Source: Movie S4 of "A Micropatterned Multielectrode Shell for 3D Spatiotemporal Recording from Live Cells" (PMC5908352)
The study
The authors build chips carrying tiny four-armed grippers ("shells") with a gold electrode in each arm. When a copper layer underneath dissolves, stress in a SiO/SiO2 bilayer folds the arms inward around cells lying on top. Primary ventricular cardiomyocytes from 2-day-old Wistar rats are cultured on the chips.

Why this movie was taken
It is part of the description of how cells and folded electrodes interact. One field shows two shells with cultured cardiomyocytes: an open, planar one on the left and a closed one on the right. The lines leading away from the shells are gold interconnects to bond pads. No fluorescent marker is described for this movie; the orange tint is not explained. Frame interval, duration and scale bar are not given; open shells on these chips measure 52 to 170 µm panel to panel.

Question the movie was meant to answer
Do the cells and the shell arms move over time, and how does the closed shell compare with the open one?

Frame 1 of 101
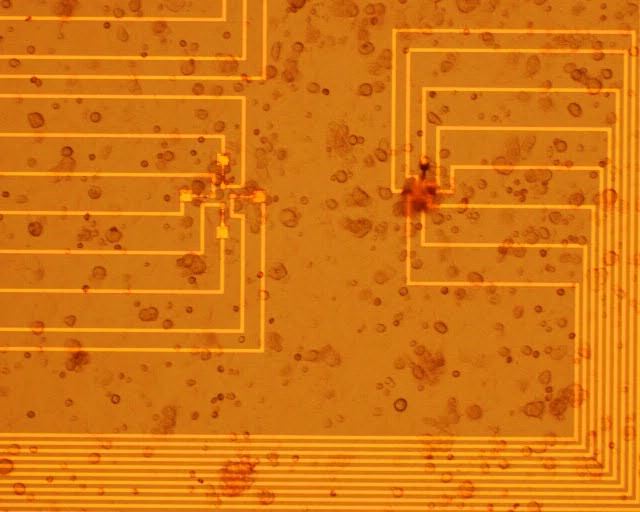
Neonatal rat ventricular cardiomyocytes lie on a chip with two four-armed electrode shells, and the question is whether their contraction moves the shells. In general, such cells can beat without a nerve: membrane depolarisation opens L-type calcium channels, the entering calcium releases more from the sarcoplasmic reticulum, and myosin pulls on actin until calcium is pumped away. Gap junctions let touching cells fire together, and adhesions pass the force to whatever they grip. A folded arm is thin and partly freed from the chip, so an attached, beating cell could tug it, while the same contact would bring the electrode close to the membrane.

The cells that stand out are rounded, single or in small clumps, with seemingly bare gaps between them. The gaps need not be empty, because thin spread cells give little contrast without a label; in the study's own calcium movie of such a culture, a sheet between the rounded cells lights up as one. Coupling therefore cannot be judged from this frame. Rounded cells could be resting on such a sheet, weakly attached or dying; without a viability marker I cannot tell. The open shell lies flat, its four end pads all in focus. The closed shell is a compact, dark, blurred mass rising out of focus, probably folded arms with cells in or against it, though the two cannot be separated. One still frame cannot show whether anything is beating.

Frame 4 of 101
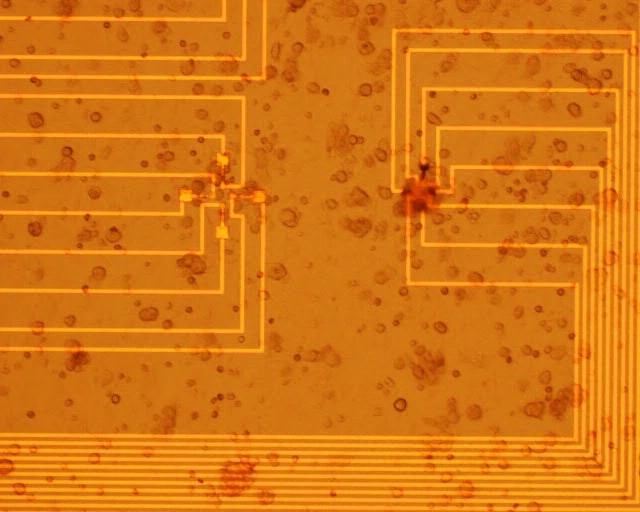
The cardiomyocytes and both shells are nearly quiet over these four frames. No single cell or clump visibly shortens, and the flat arms of the open shell hold still against their gold leads. The closed shell only settles: one arm stands apart from the folded mass as a dark stalk and pad, and the bright patch just beyond that pad opens slightly by frame 3. This could be the tail of a recoil from a contraction that ended just before the recording, but so small a change does not prove it.

This does not show that the cells are inactive. Cultured neonatal rat cardiomyocytes often beat about twice a second (129 per minute in one study, PMC3440323) and relax between beats, so if these frames are closely spaced, they could all fall within one rest phase. The frame interval is unknown. Rounded cells also probably have few aligned sarcomeres and small adhesions, so a weak twitch might move the membrane or an arm too little to see at this magnification.

The loose-looking cells keep their places too, so they are not drifting in the medium. They are at least resting on the chip or on other cells, though that does not prove firm adhesion.

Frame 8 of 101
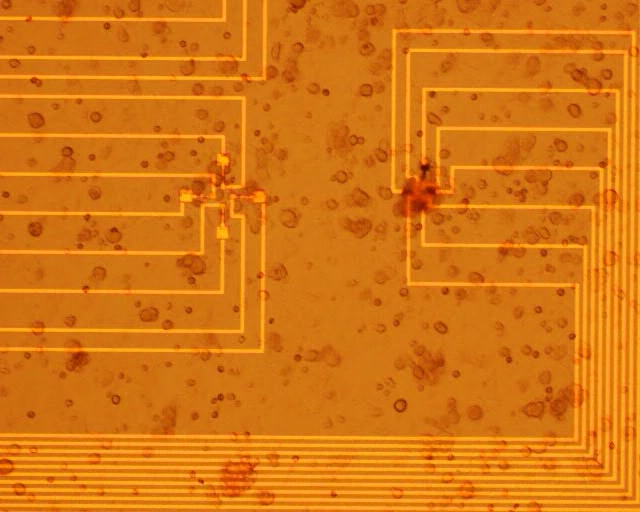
The closed shell is pulled for the first time, and cardiomyocytes across the field move with it. The arms still rest at frame 5; at frames 6 and 7 the arm opposite the separate one is drawn toward the shell's centre by about a fortieth of the open shell's span, uncovering its gold lead, while the bright patch beyond the separate arm's pad shrinks and dims. By frame 8 the opposite arm is about two thirds released. Many scattered cells shift at the same frames by a few percent of a cell width, in different directions, while the leads stay put. A sliding chip or a focus change would not move neighbours in different directions, but a contracting layer of coupled cells would. Calcium has probably just risen, myosin has shortened the cells, and their grip has carried the force to the arms.

The open shell's pads do not move, although cells around it do. Its flat arms are probably still held to the chip.

The separate arm's dark pad is probably tilted, reflecting light away from the lens. In the study's folding movie, arms on a chip without visible cells also darken as they tilt, so darkness alone does not mark cells.

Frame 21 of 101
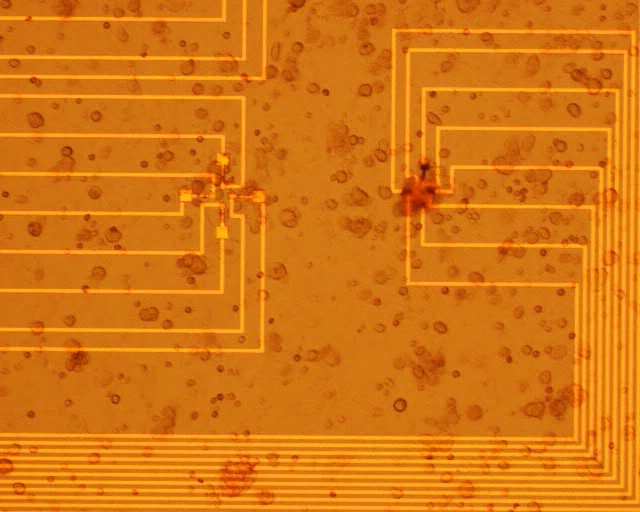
The cardiomyocytes are beating regularly: the closed shell recoils from its first pull, is pulled again at frame 14, recoils, and is pulled a third time at frame 21. In each pull the arm opposite the separate one is drawn inward, the bright patch beyond the separate arm's pad fades, and the folded lobe on the open-shell side covers the bend of its gold lead. The pulls come about seven frames apart, with rest between them, as expected when calcium rises briefly, myosin shortens the cell, and calcium is then cleared.

The scattered cells keep the same time. They shift with each pull and return with each recoil, on both sides of the chip, by a few percent of a cell width. The rounded cells may be contracting themselves or riding on thin spread cells beneath them; the movie does not separate the two. Such timing across the field fits cells coupled electrically, probably by gap junctions. Confluent neonatal rat cardiomyocytes are known to synchronise in this way (PMC5943481).

The open shell's pads stay still against their leads while cells around them shift. Beating nearby is therefore not enough to move a flat arm.

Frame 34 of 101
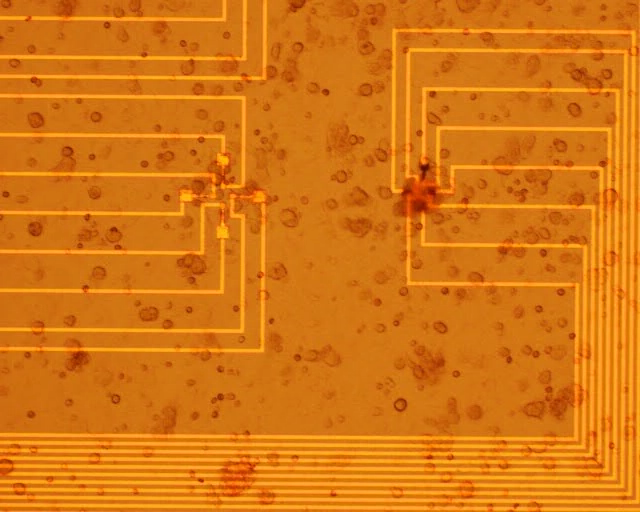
The cardiomyocytes relax from the third beat by about frame 24, contract again at frames 28 and 29, and are at rest at frame 34. The closed shell follows each step. The bright patch beyond the separate arm's pad closes and reopens, and the opposite arm moves inward and returns, so the change is reversible rather than an arm slipping or peeling away. As calcium is pumped back into the sarcoplasmic reticulum and out of the cell, myosin lets go, and the stretched cells and elastic bilayer probably pull the arms back.

The folded arms do not close evenly. The arm opposite the separate one moves most, toward the shell's centre, and the arm facing away from the open shell also moves inward. The arm facing the open shell moves slightly outward. The mass is thus drawn mainly toward the separate arm and a little toward the open shell. A single cell squeezing from inside should draw all arms inward, so the load probably comes from uneven attachments, perhaps including cells outside the shell.

The scattered cells shift with the fourth beat too, and the leads and the open shell's pads again stay still.

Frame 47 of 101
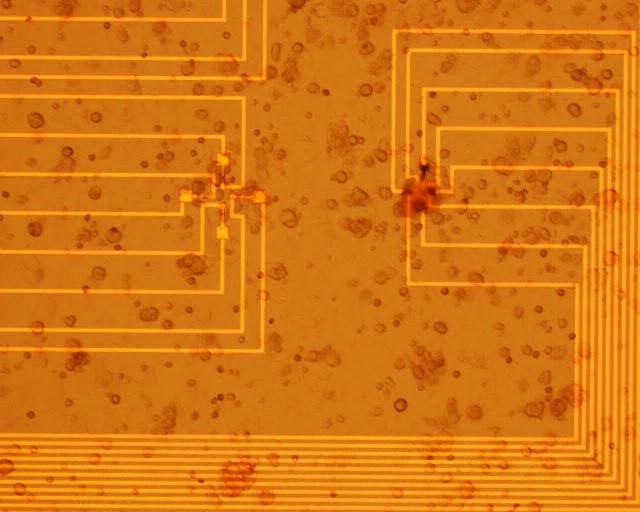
The cardiomyocytes beat twice more, near frames 35 to 36 and at frame 43, and the closed shell is back at rest by frame 47. Each time the opposite arm is drawn inward, the bright patch beyond the separate arm's pad dims, and the scattered cells shift with them. The six pulls so far are each about seven frames apart, so the rhythm is steady at this frame spacing.

Each pull takes one or two frames to build and about three to let go. A fast rise and slower fall is what a cardiac twitch usually looks like: calcium floods in quickly through L-type channels and from the sarcoplasmic reticulum, but pumps and the sodium-calcium exchanger need longer to remove it. The bilayer's own recoil and the fluid around the arms could slow the return as well.

One cell or region probably sets the pace by depolarising slowly between beats until it fires, and gap junctions spread the action potential. The movie does not show where that starts, because shell and cells move within about a frame of each other. The open shell's pads stay still.

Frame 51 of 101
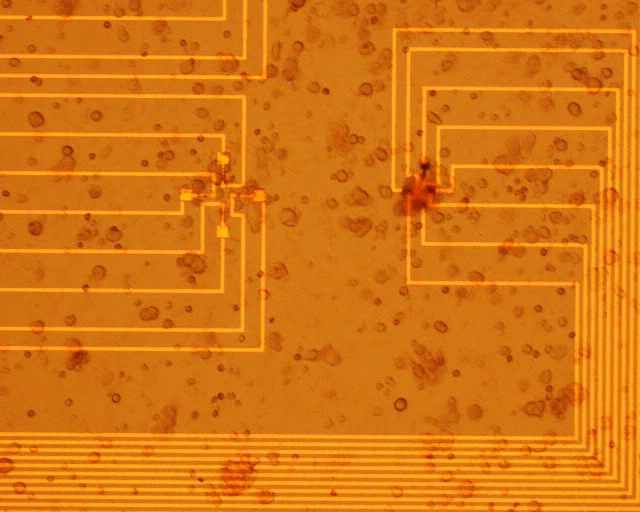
The cardiomyocytes contract a seventh time, again about seven frames after the last beat. The closed shell begins to move at frame 49, is fully pulled at frame 50, and by frame 51 the opposite arm is already starting back, while the bright patch beyond the separate arm's pad is still dim and the lobe on the open-shell side still partly covers the bend of its lead. Scattered cells shift at frames 49 to 51 as well, in the same timing.

The whole field also jumps slightly at frame 51, but the arms and cells had begun moving two frames earlier, so this jump did not cause the pull. It moves leads, shells and cells together, whereas a beat moves cells in different directions against fixed leads.

The arms are therefore probably loaded by cells that belong to the same synchronised culture, not by one independently paced cell. The open shell's pads move only with the chip.

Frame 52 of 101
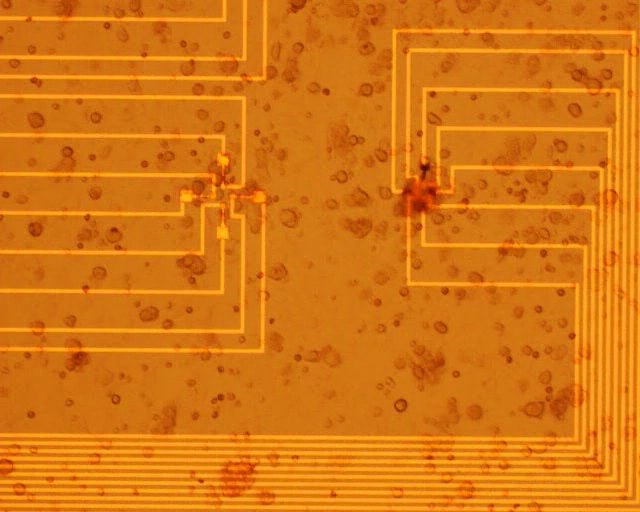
The cardiomyocytes relax, and the closed shell is most of the way back to rest. The arm opposite the separate one has nearly returned over its lead, the lobe on the open-shell side again uncovers the bend of its lead, and the bright patch beyond the separate arm's pad has about half reopened. The scattered cells have gone back to their places in the same frame. Calcium is probably being cleared and myosin detaching, while the bilayer and the stretched cells return the arms.

The separate arm finishes later than the opposite one. It may be gripped by cells that relax a little later, or tilting back against the fluid may take longer; the frames cannot choose between these. Recoil spans two to three frames after the peak at frame 50. If this is an ordinary neonatal twitch, which in general relaxes over a few tenths of a second, the frames are probably less than about a tenth of a second or two apart.

The whole field also shifts back slightly in this step, with the leads, so it does not account for the arms moving against their leads.

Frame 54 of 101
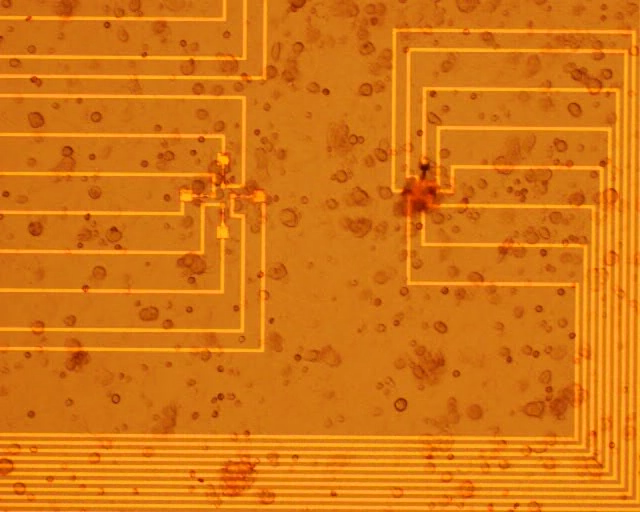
The cardiomyocytes and the closed shell are at rest after the seventh beat. The bright patch beyond the separate arm's pad is now fully open, so this slower arm has completed its recoil. The opposite arm keeps its rounded resting form, and the lobe on the open-shell side leaves the bend of its lead uncovered. The cells are probably in diastole, with calcium low and few myosin heads attached, and the stressed bilayer holds the arms in their resting fold.

The whole field shifts slightly again, yet the arms and the scattered cells keep their positions against the leads. Small movements of the chip therefore do not flex the arms, and a beat does so without needing one.

The open shell also moves only with the chip. The cells around it are quiet together with those around the closed shell, as expected if the whole field shares one rhythm.

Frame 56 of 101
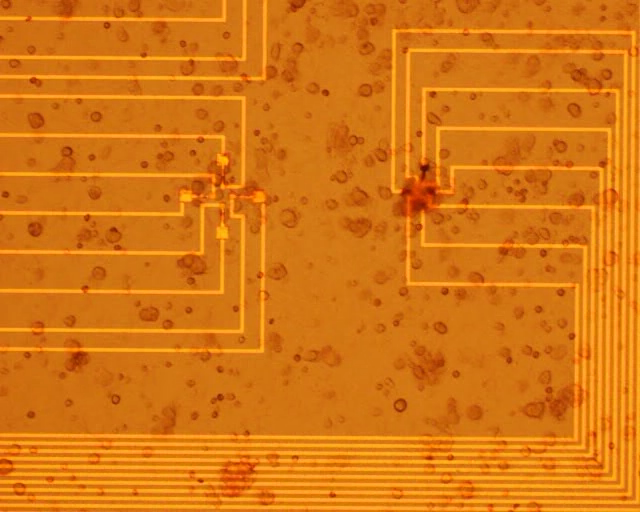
The cardiomyocytes begin their eighth contraction, on time. The closed shell still rests at frame 55; at frame 56 the arm opposite the separate one is more than halfway through its inward movement, the bright patch beyond the separate arm's pad has started to dim, and the lobe on the open-shell side is sliding over the bend of its lead. The scattered cells have started to shift too.

This onset comes about seven frames after the last one, so it is the next regular beat rather than an extra one. The opposite arm is further along than the separate arm, so the arms do not load at exactly the same rate, perhaps because they are gripped at different points or by different cells. The time between beats has been long enough for the arms to return fully, which suggests that calcium falls far enough for myosin to let go each time.

The open shell's pads stay still against their leads.

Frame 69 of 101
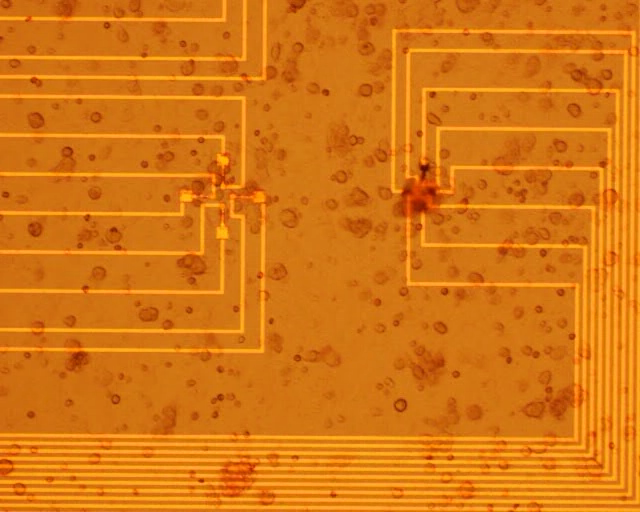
The cardiomyocytes complete the eighth beat, beat a ninth time, and are at rest at frame 69. The closed shell is fully pulled at frame 57 and mostly released by frame 59; it is pulled again at frames 64 and 65 and released by about frame 67. In each cycle the opposite arm moves inward and back and the bright patch beyond the separate arm's pad closes and reopens, while the scattered cells shift and return with it. Calcium is probably rising and being cleared fully in every cycle, because the contractions stay separate and do not fuse.

The arms return to nearly the same resting shape each time. That fits an elastic bilayer and a contact that holds through repeated loading, rather than arms slowly folding further or a cell peeling away.

The rhythm remains close to seven frames per beat. The cells around the open shell keep the same time, but its pads do not move, so the contrast between the shells lies in how the arms take up force and not in whether nearby cells beat.

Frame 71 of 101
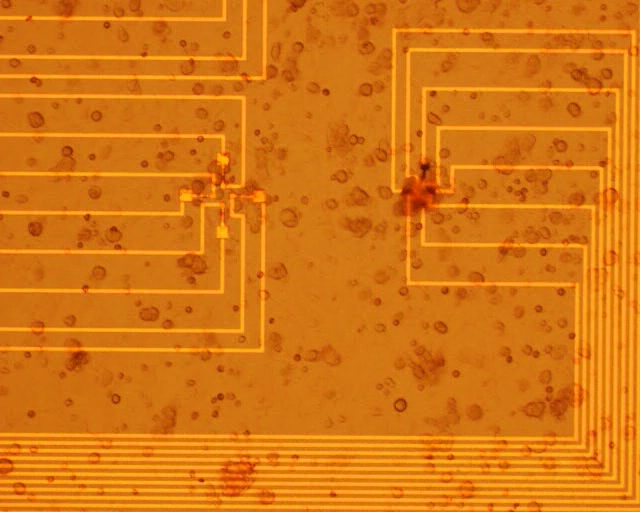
The cardiomyocytes contract for the tenth time, and the closed shell's arms are loaded abruptly. At frame 70 they have barely begun to move; one frame later the opposite arm is drawn inward, the bright patch beyond the separate arm's pad has dimmed, and the lobe on the open-shell side covers the bend of its lead. The scattered cells make the same step. Such a sharp onset fits the fast calcium rise that follows an action potential, with myosin engaging in many cells almost together.

This beat comes about seven frames after the ninth, so the steady rhythm continues. The chip hardly moves in this step, so a jolt does not explain the pull. Scattered cells also shift in different directions, which movement of the chip would not produce.

The open shell's pads stay still against their leads, although cells beside them shift.

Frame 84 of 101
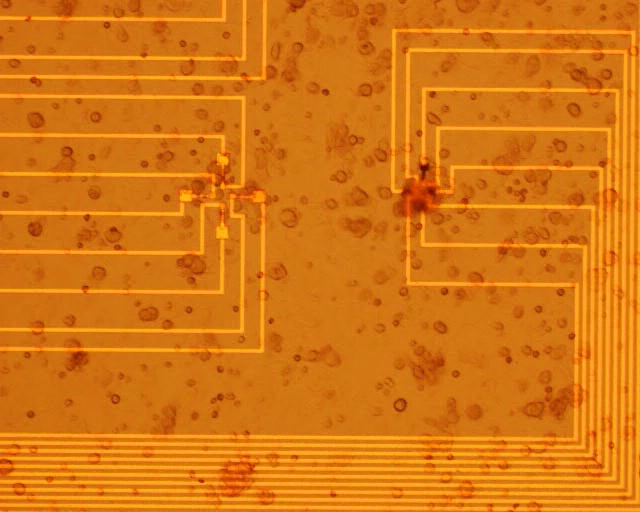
The cardiomyocytes relax from the tenth beat by about frame 74, beat an eleventh time at frames 79 and 80, and are at rest at frame 84. The closed shell follows throughout: the bright patch beyond the separate arm's pad reopens, closes and opens again, and the opposite arm moves in and back without visible lasting slip. Calcium has probably fallen by frame 84, so myosin has detached and the arms have recoiled.

The interval between these two beats is a little longer than most, but by less than one frame, so at this frame spacing it may be only a sampling effect. One pacemaker site firing steadily, with its action potential spreading through coupled cells, explains the timing simply. Scattered cells far from the shell shift in the same frames, and no travelling delay can be made out. None is expected: in cultured neonatal rat myocytes the action potential spreads at about 27 cm per second (PMC3564921), which would cross this field in a few thousandths of a second.

The open shell's pads show no local movement.

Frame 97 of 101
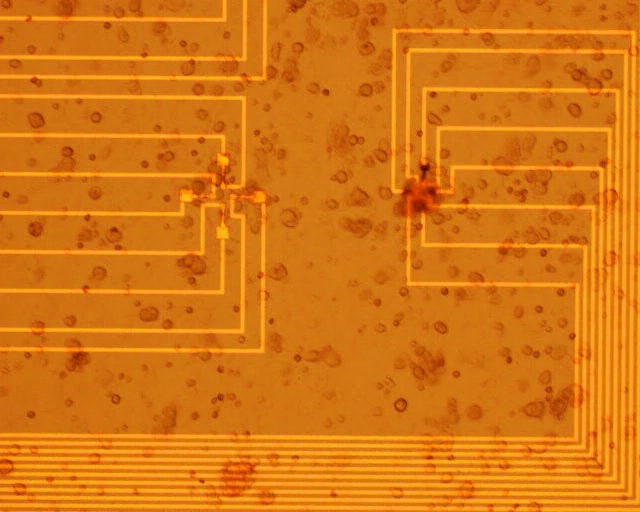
The cardiomyocytes beat twice, at frame 86 and at frame 93, and rest at frame 97. The closed shell is drawn in and let go each time: the opposite arm moves inward, the bright patch beyond the separate arm's pad dims, and both recover within about three frames. At frames 90 and 91 the shell is fully relaxed, which is the rest phase between two regular beats.

The thirteen pulls so far come about seven frames apart with no beat missing and no clear early one. The size of the pull also stays nearly the same, with no sign of strong and weak beats alternating, so calcium release and the grip on the arms are probably steady from beat to beat. The contact and the elastic bilayer have survived every cycle seen here.

The scattered cells shift in time with both beats, though no single cell can be seen to shorten from end to end. The open shell's pads remain still, so local movement of an electrode is confined to the closed shell while beating is not.

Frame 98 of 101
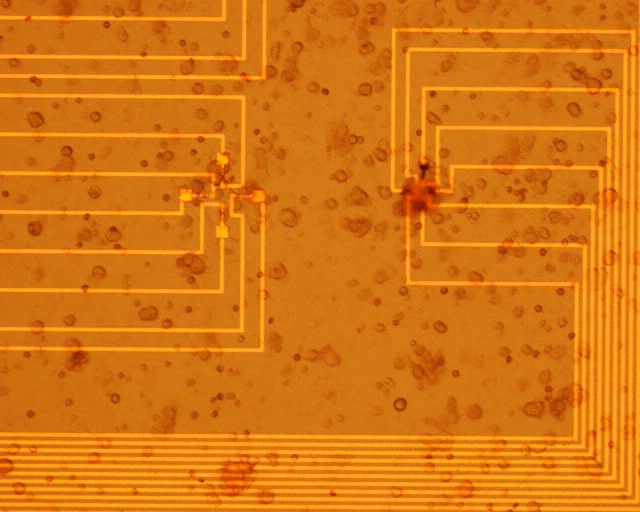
The closed shell and the cardiomyocytes stay at rest while the chip itself shifts slightly. The leads, both shells and the scattered cells move together, but the bright patch beyond the separate arm's pad remains open, the opposite arm keeps its rounded resting form, and the bend of the gold lead remains uncovered.

As near frame 54, the field moves without flexing the arms. A chip movement of this size is therefore not what pulls them, which again favours force from the cells. The cells are probably still in diastole, with calcium low and few myosin heads attached. The seven-frame rhythm puts the next beat at about frame 100.

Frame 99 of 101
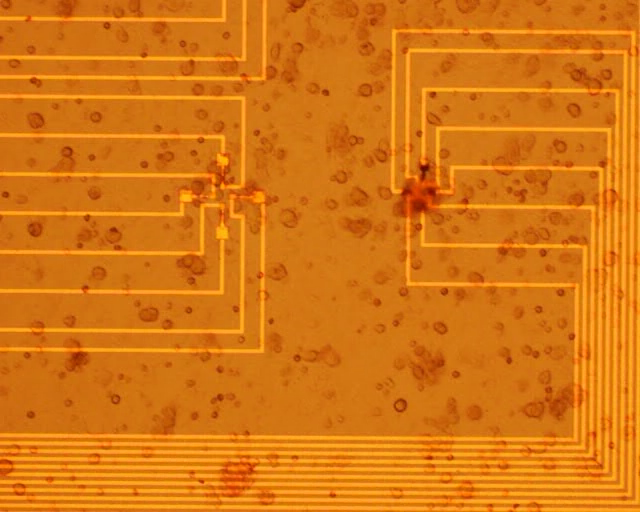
The closed shell may be just starting its next pull, so the cardiomyocytes are probably leaving diastole. The chip shifts again, but against its own lead the arm opposite the separate one has begun to move slightly inward, and the arm facing the open shell is no longer quite at rest. The bright patch beyond the separate arm's pad is still open and the bend of the lead is still uncovered, so the full pull has not developed.

The scattered cells, taken together, also begin to shift by a very small amount. A first small movement followed by a large one would match earlier beats, such as the step at frame 49 before the pull at frame 50. The change is close to the limit of what can be measured in a single frame, so it is tentative.

The open shell's pads move only with the chip.

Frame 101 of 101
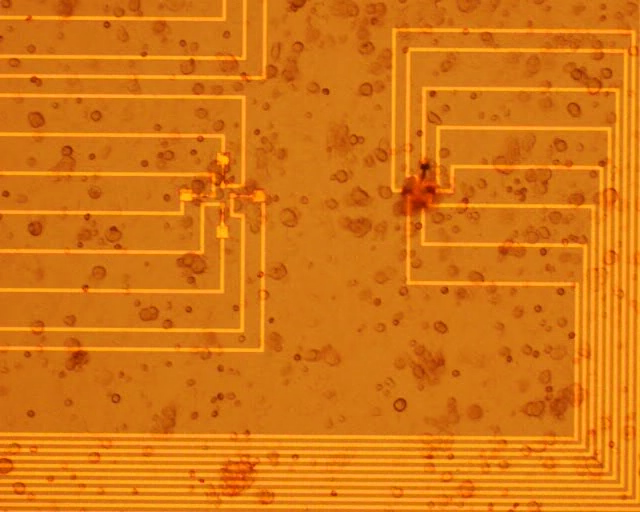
The cardiomyocytes contract a fourteenth time as the movie ends, about seven frames after the previous beat. At frames 100 and 101 the arm opposite the separate one is drawn inward, the bright patch beyond the separate arm's pad shrinks and dims, and the lobe on the open-shell side covers the bend of its gold lead. By frame 101 the opposite arm is just starting back, while the separate arm is still held, as in the seventh beat. The rest of the recoil falls outside the recording.

The scattered cells shift with this beat too. The chip also jumps slightly between these frames, but the arms and cells are already displaced at frame 100, before that jump.

The movie therefore shows a synchronised, steadily beating culture whose contraction repeatedly flexes the closed shell. The flat pads of the open shell stay still while cells around them shift. That makes adhesion between cells and folded arms likely, but the movie does not show the contacts themselves, and no single cell is seen to shorten.

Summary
Neonatal rat ventricular cardiomyocytes can beat on their own: depolarisation raises calcium, myosin pulls on actin, and calcium clearance lets the cell relax. Here the culture beats in step, and the closed shell moves with it. The shell is pulled fourteen times, near frames 7, 14, 21, 29, 36, 43, 50, 57, 64, 71, 79, 86, 93 and 100, one beat about every 7.2 frames. In each pull the arm opposite the separate one is drawn toward the centre by about a fortieth of the open shell's span, the bright patch beyond the separate arm's pad dims, and the lobe on the open-shell side covers the bend of its lead. A pull builds in one or two frames and is released in about three; the last is cut off. The arms return to nearly the same shape each time, so no lasting slip shows. Scattered cells on both sides of the chip shift in the same rhythm by a few percent of a cell width, in different directions, while the leads and the open shell's pads stay still. The rounded cells probably sit on, or belong to, a thin spread layer that gives little contrast.

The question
Both the cells and the closed shell's arms move over time, and they move together: compare frames 5, 7 and 10, or 55, 57 and 60. The open shell's pads do not measurably move, although most of the cells around it shift with the beat. The difference therefore does not come from a lack of beating cells nearby. Flat arms are probably still held to the chip, and in-plane pulling would hardly bend them, whereas folded arms are free to flex. A jolt is a poor explanation, because neighbouring cells move in different directions, the arms' movement does not follow the chip's small shifts, and shifts at frames 54 and 98 left the arms unflexed. The movie supports cells gripping the folded arms, but it does not show the contacts, and no single cell is seen to shorten. The beat rate cannot be given without the frame interval; at the 129 beats per minute reported for one such culture (PMC3440323), a frame would last about 65 milliseconds.

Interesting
1. The seemingly separate cells beat together. I am confident of the shared timing, less sure of its route. Gap junctions in a thin spread layer are likely, since confluent cultures of these cells synchronise (PMC5943481) and the study's calcium movie shows a sheet lighting up as one. Connexin-43 staining and a gap-junction blocker would test it; faster imaging could find where each beat starts.

2. The closed shell does not squeeze evenly. The mass is drawn toward the separate arm and slightly toward the open shell, and the arm facing the open shell moves a little outward. I am fairly sure of the movement. It could reflect uneven grip inside the shell or pulling by cells outside it. Staining for sarcomeres and vinculin in three dimensions, or cutting the cells around the shell, would separate these.

3. The rhythm and the size of the pulls are steady, with differences between intervals of less than a frame or so. Recording each arm's electrode during the movie would show whether every pull follows an action potential. A myosin inhibitor such as blebbistatin should stop the arms without stopping the beat: in murine ventricular cultures it left the mean beat rate unchanged (PMC9541716). Loss of the electrode signal along with the motion would instead point to a motion artefact.

